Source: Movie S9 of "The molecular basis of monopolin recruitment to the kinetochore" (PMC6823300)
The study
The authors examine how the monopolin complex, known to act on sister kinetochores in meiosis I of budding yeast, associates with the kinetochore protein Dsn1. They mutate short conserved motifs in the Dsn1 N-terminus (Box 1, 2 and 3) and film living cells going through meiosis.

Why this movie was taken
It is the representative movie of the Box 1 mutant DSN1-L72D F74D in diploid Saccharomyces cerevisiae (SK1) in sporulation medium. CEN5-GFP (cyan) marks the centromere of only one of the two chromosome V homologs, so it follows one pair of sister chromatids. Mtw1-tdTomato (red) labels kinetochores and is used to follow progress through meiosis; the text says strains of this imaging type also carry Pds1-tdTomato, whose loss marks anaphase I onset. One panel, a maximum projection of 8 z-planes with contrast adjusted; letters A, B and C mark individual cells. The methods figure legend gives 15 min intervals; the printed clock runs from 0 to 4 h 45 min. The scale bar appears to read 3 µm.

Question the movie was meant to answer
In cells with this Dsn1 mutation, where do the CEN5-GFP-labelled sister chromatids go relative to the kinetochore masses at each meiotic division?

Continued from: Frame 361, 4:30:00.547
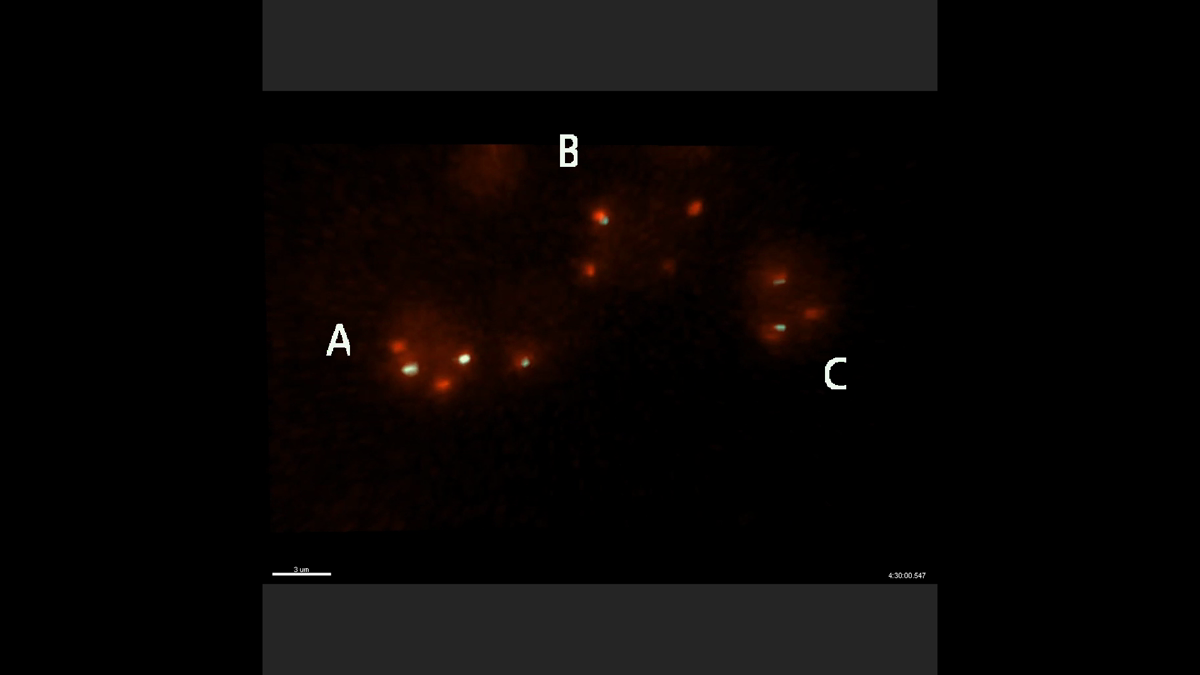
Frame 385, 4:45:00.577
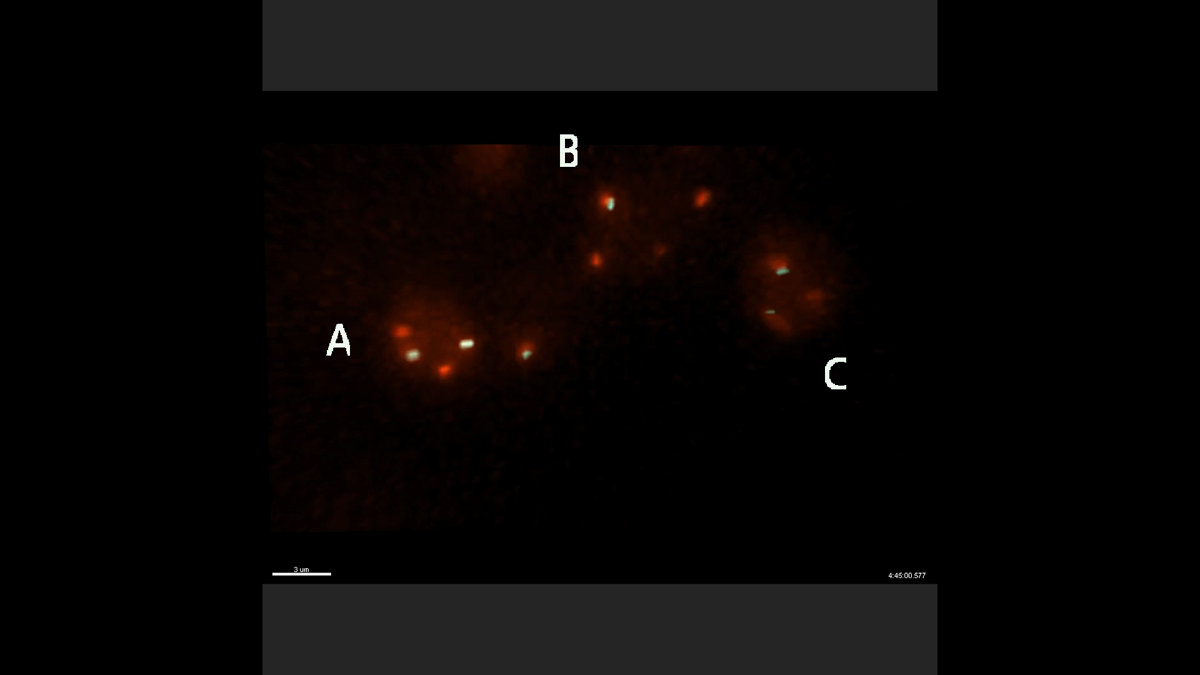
The three cells appear to be at rest after meiosis II, with their separated chromosome sets no longer being pulled apart. In A, the labelled sisters stay about 2.9 µm apart in different sets. In C, they ease from about 2.4 to 2.2 µm, still beside different Mtw1 clusters. B's outermost cluster holds at about 5 µm from the GFP-bearing one, while the faintest shifts slightly inward. That favours nuclei settling over continued spindle elongation. B's second sister remains unseen.

The lasting difference between the cells was set at anaphase I: A sent its sisters to opposite poles, while B and C kept them together. The Box 1 mutation therefore probably weakens monopolin's grip on Dsn1 without always abolishing co-orientation of this pair. A's split could instead reflect early loss of centromeric cohesion followed by independent attachment. Three selected cells cannot give the frequency, and the movie does not measure monopolin binding.

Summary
In meiosis I, monopolin docked on Dsn1 normally joins sister kinetochores so that they follow one pole, while protected centromeric cohesin holds the sisters together until meiosis II. Here the Dsn1 Box 1 motif is mutated. At 0:00–0:45 the labelled sisters stay close together in undivided nuclei, with tdTomato haze consistent with Pds1. By 1:00, A and C have divided their kinetochores and lost most of that haze: A's sisters go to opposite masses, whereas C's go to one. B does the same as C by 2:00. The masses then draw together and resolve into more Mtw1 clusters as meiosis II spindles probably form. C's sisters lie on separate clusters by 1:45, hold about 1.4–1.6 µm apart through 2:15 as if under metaphase II tension, and are over 4 µm apart by 2:30; B's reach different clusters by 3:15. A appears to enter anaphase II by 2:15, with one sister in each half. From about 3:45 the chromosome sets mostly settle, with A and B showing four clusters and C three clear ones.

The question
The movie answers this partly. At anaphase I, A splits its sisters between the two kinetochore masses (1:00), while C (1:00) and B (2:00–2:15) send both to one mass. At meiosis II, C clearly separates its sisters (2:15–2:30). B does so by 3:15, although only one focus is visible from 3:30. A's sisters, already apart, end in two of four clusters. The Box 1 mutant can therefore mis-segregate sisters in meiosis I, but not in every cell. Three selected cells cannot give a frequency, no wild type is shown here, and monopolin binding is not measured.

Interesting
1. A goes from anaphase I to apparent anaphase II in about 75 min, much like B and C (75–90 min), although its lone chromatids cannot bi-orient. The spindle checkpoint may tolerate them once attached. Confidence is low with one cell and 15 min sampling; time many cells with and without Mad2.

2. A's sisters part by 5 µm within one interval, with no stretched intermediate seen. Without Mam1, bi-oriented sisters usually stay within 2 µm because centromeric cohesin persists, although losing mono-orientation partly weakens cohesin (PMC6426077). A's cohesin may therefore have been unprotected or too weak to resist bi-orientation. The split is clear, the cause uncertain. Film every 1–2 min with labelled Rec8 and Sgo1, and test non-cleavable Rec8.

3. B shows only one sister from 3:30 onward, and C's Mtw1 weakens while A's persists. Depth or bleaching is the likeliest cause, but kinetochore remodelling or a sister lying apart from its nucleus is possible. Confidence is low; use deeper z-stacks with nuclear and spore-membrane markers, then score CEN5-GFP in the spores.

